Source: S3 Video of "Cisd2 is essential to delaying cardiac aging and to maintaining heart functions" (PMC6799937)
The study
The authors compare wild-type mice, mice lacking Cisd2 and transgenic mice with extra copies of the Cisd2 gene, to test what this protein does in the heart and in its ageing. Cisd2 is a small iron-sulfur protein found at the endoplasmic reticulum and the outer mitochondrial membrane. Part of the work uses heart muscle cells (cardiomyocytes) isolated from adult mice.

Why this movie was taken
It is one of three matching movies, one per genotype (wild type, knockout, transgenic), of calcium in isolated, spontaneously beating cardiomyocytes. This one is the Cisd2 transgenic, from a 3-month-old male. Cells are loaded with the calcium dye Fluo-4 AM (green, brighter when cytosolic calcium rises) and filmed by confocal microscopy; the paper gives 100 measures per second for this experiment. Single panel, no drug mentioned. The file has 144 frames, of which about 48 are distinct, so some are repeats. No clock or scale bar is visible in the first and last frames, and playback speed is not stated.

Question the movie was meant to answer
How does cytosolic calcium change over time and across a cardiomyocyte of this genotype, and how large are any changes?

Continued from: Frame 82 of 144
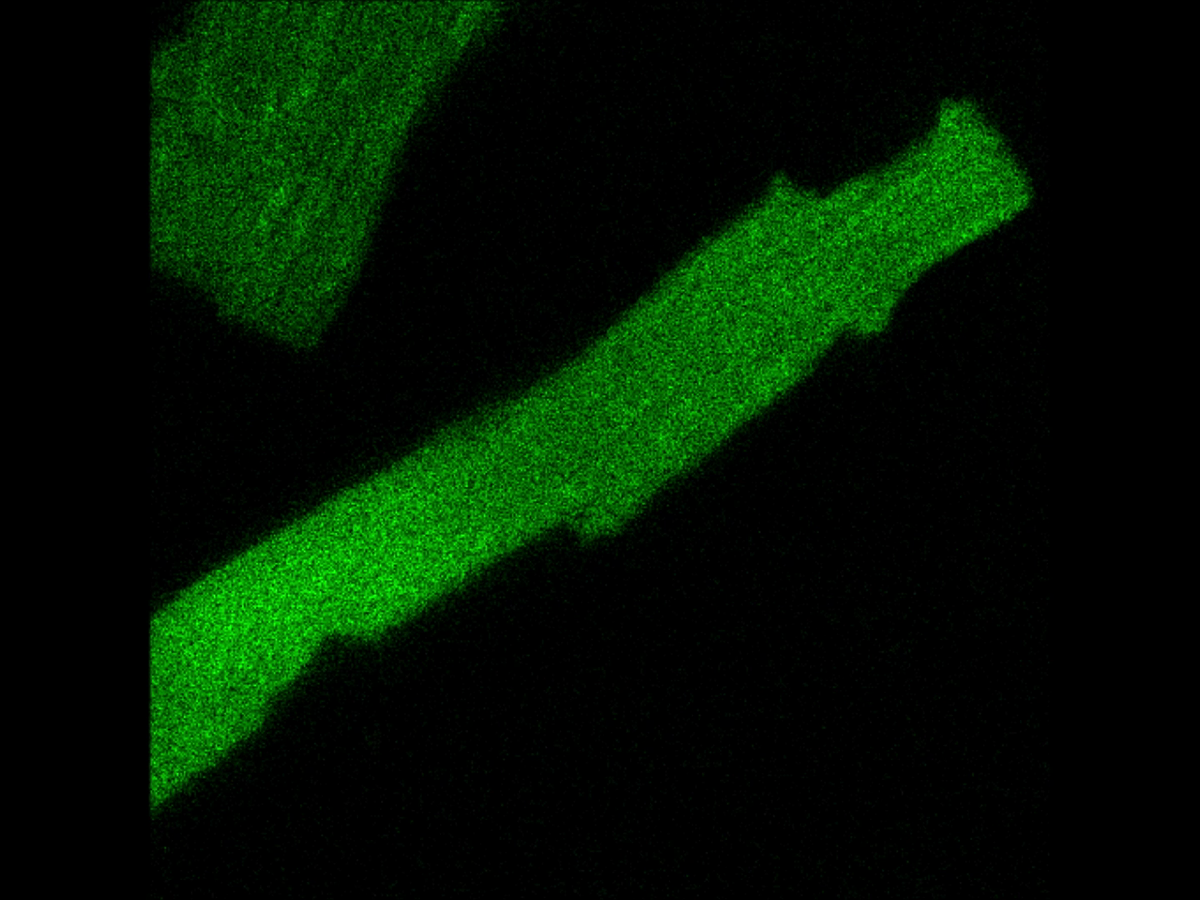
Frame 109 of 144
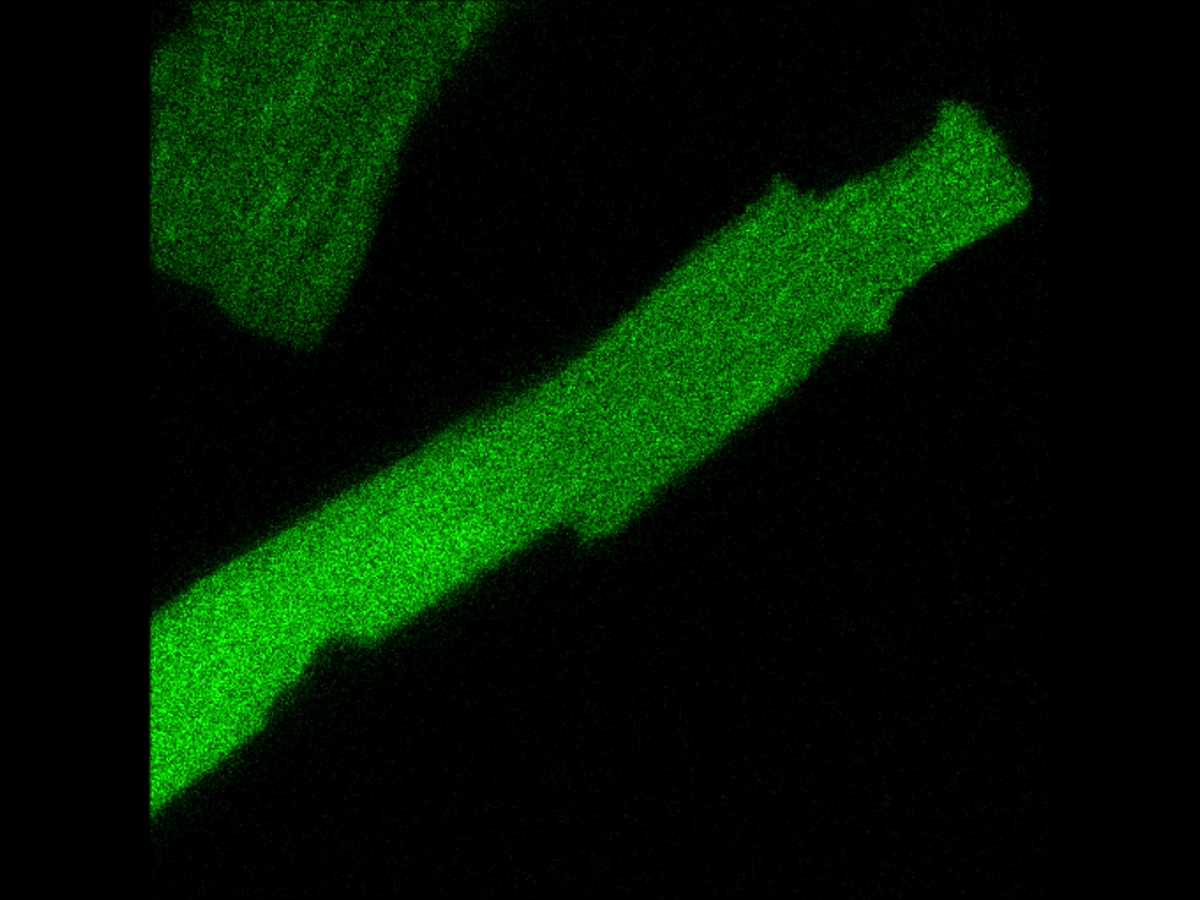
The main cardiomyocyte keeps producing calcium waves, and both their starting point and their reach vary. The far stretch first fires late, at about 1.7 times rest when everything on the free-end side of the last flank step has recovered, as if calcium crossed the step after a delay or a separate wave entered from beyond the field.

The next wave appears in the middle, with resting calcium on both sides, while the far stretch is still clearing; it fades out just before the step. The one after fills the cell from the free end to beyond the middle and also leaves the far stretch at rest. The latest begins on the free-end side: Fluo-4 is high from the free end to a sharp, slanted edge, and one recorded image later the far part is bright, including the stretch beyond the step, while the free-end side has nearly cleared.

Thus two waves in succession fail at the step before one passes, which suggests that the far stretch keeps its own slower recovery. The slant of the edges is what scanning does to a moving front; fronts that start in the middle cannot come from scanning a synchronous release. Rest returns to a similar level, and the neighbour remains quiet.

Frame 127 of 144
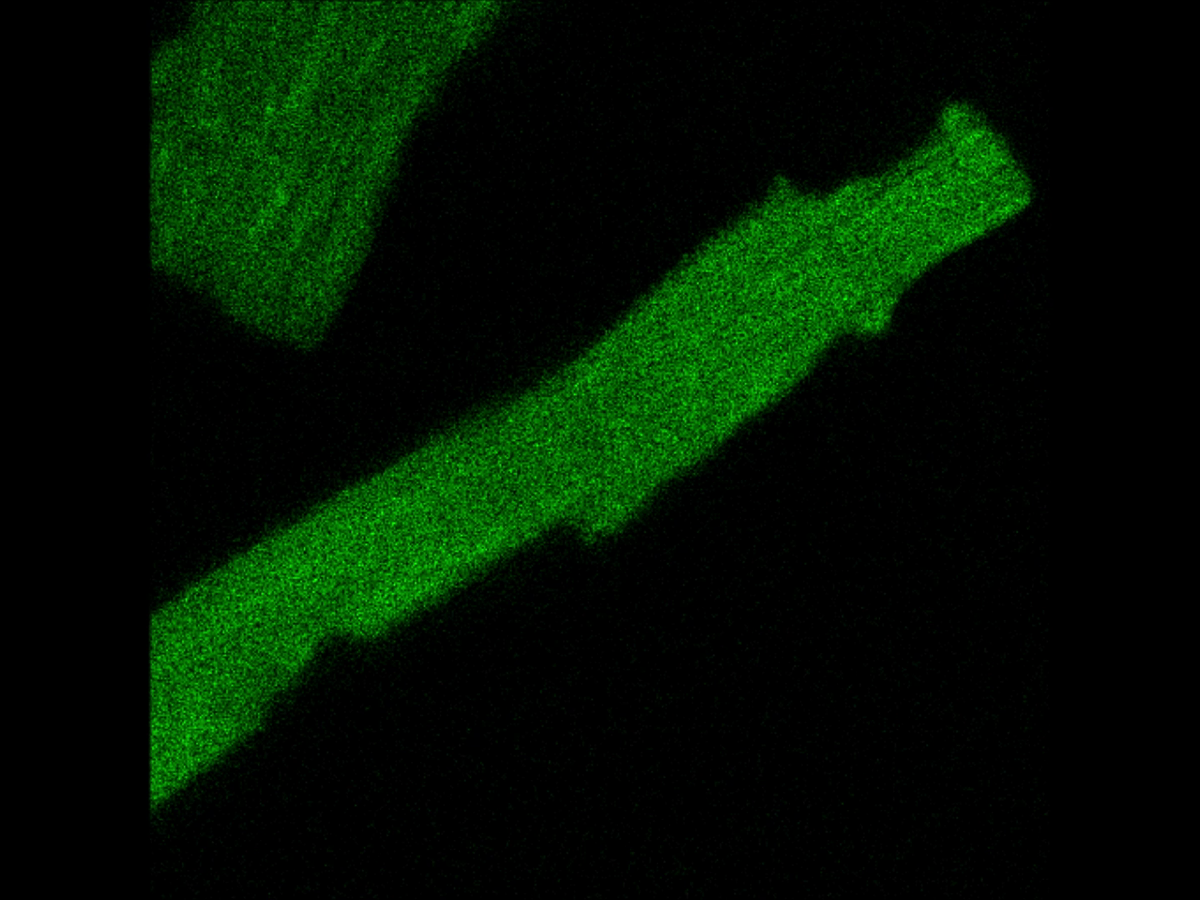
The main cardiomyocyte is now firing its free-end side and middle at a regular pace while the far stretch fails to follow. As the interval opens, the far stretch is still at about 1.6 times rest although it was already bright one recorded image earlier and the rest of the cell has recovered. It either holds calcium longer or has released again.

Two strong releases follow, three recorded images apart, each filling the cell from the free end to a sharp edge, slightly farther along in the second. After the first, a fading band remains short of the last flank step, with resting calcium beyond it. After the second, by the current frame, only a residue of about a tenth marks the same place, again with nothing beyond. A wave that had crossed would have left its latest, brightest residue in the far stretch, so both probably died at the step. A far stretch that has just stayed high for longer could be refractory, with its store or ryanodine receptors not yet recovered.

In the second release the neck is a little dimmer than the free end, so the wave may again have begun near the neck. Resting signal shows no build-up, and the neighbour remains quiet.

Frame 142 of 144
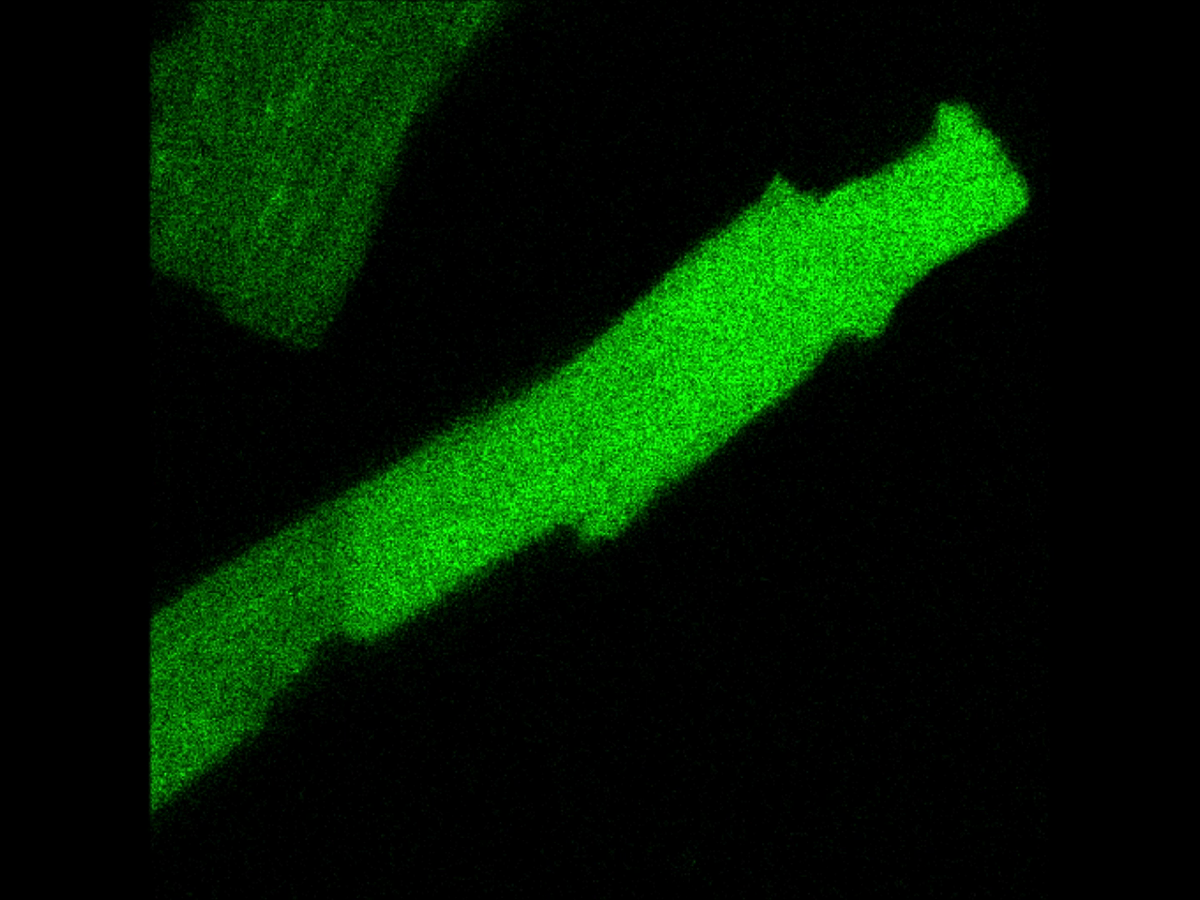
The main cardiomyocyte completes one calcium wave that does enter the far stretch and starts another. From rest, Fluo-4 rises to about 1.7 times its resting level through the half leaving the field, including the stretch beyond the last flank step, while the neck has already fallen to about 1.1 and the free tip to 1.3. The lowest signal at the neck is what a wave that began there and spread both ways would leave. One recorded image later only the far stretch is bright, still about 1.7 times rest, and then the whole cell rests. After two waves that stopped at the step, the third has passed, in keeping with a far stretch that recovers more slowly than the rest.

The new release then covers the cell from the free end to a sharp edge near the last flank step, and the free end pulls in slightly, so the myofilaments are beginning to shorten. Whether this wave crosses the step is not recorded. Scanning line by line would skew such an edge, but the order of firing and clearing still shows release spreading along the cell; what starts each wave, including any electrical trigger, is not reported by Fluo-4.

The neighbour stays quiet, its spots persisting.

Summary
The transgenic cardiomyocyte repeatedly releases calcium as waves that travel along it, begins to shorten slightly and clears the calcium again. The waves probably spread by calcium-induced calcium release through ryanodine receptors of the sarcoplasmic reticulum; SERCA and the sodium-calcium exchanger normally lower calcium and let the myofilaments relax. Fluo-4 reports only the calcium.

The cell starts on the tail of a release (frame 1) and is at rest by frame 4. Releases are first recorded at frames 13, 25, 37, 46, 58, 70, 79, 88, 97, 106, 115, 124, 133 and 142, about 1.6 to 1.9 times rest. The 133 release is already clearing near the free end but full in the far half. Most of each local rise is gone one recorded image later, and resting signal stays level.

Most waves begin on the free-end side or near the neck; at 79 and 88 only the middle is bright, with fronts on both sides. The stretch beyond the last flank step fires after only six of the thirteen releases whose outcome is recorded (13, 37, 58, 79, 106, 133): every second one at first, then every third. The others fade at the step. The neighbouring cell stays quiet throughout.

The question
Largely answered for pattern, not for concentration or speed. Cytosolic calcium rises and falls in 14 releases, to roughly 1.8 times resting Fluo-4 signal; without calibration this is not a concentration, and true peaks may be missed. Spread is best seen at 106 to 109 and 79 to 85; failure at 25 to 28 and 115 to 118.

Recorded images cannot be 10 ms apart, since releases three images apart would then exceed 30 per second. Spontaneous waves in mouse myocytes in high external calcium came about 16 to 23 times per minute [PMC3857829], so intervals near a second are plausible here, but that is a guess. The matching wild-type and knockout cells also show partial waves with moving fronts, so waves are not peculiar to this genotype. The knockout cell often stays bright for about three recorded images per release, against mostly one at a given place here. Cisd2 is reported to bind Serca2a [PMC7731030], which could affect clearance, but one cell per genotype cannot show that.

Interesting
1. The far stretch follows every second wave, then every third, so that it fires about every eight recorded images while the rest speeds up. Slow store refilling, longer ryanodine receptor refractoriness or a weakly coupled second cell at the flank step could explain it. I am fairly sure of the failures, since the residue stops at the step, and unsure of the cause. Fast line scans across the step, with a junction or membrane stain, would test it.

2. Releases become more closely spaced: mostly four recorded images apart until about frame 70, then three. Pacemaking may be speeding up, perhaps through faster store refilling or warming. I am moderately sure of the change, less of its size, because coarse sampling rounds each interval. Timed line scans with membrane-voltage recording would test it.

3. At 46 and 106 the free end is full of calcium but has not yet pulled in; one image later it is slightly drawn in although calcium there has nearly cleared. Shortening may lag calcium, as myofilament kinetics would allow. Confidence is low because the shift is only about 0.3 percent of the visible length; simultaneous sarcomere-length and calcium recording would test it.

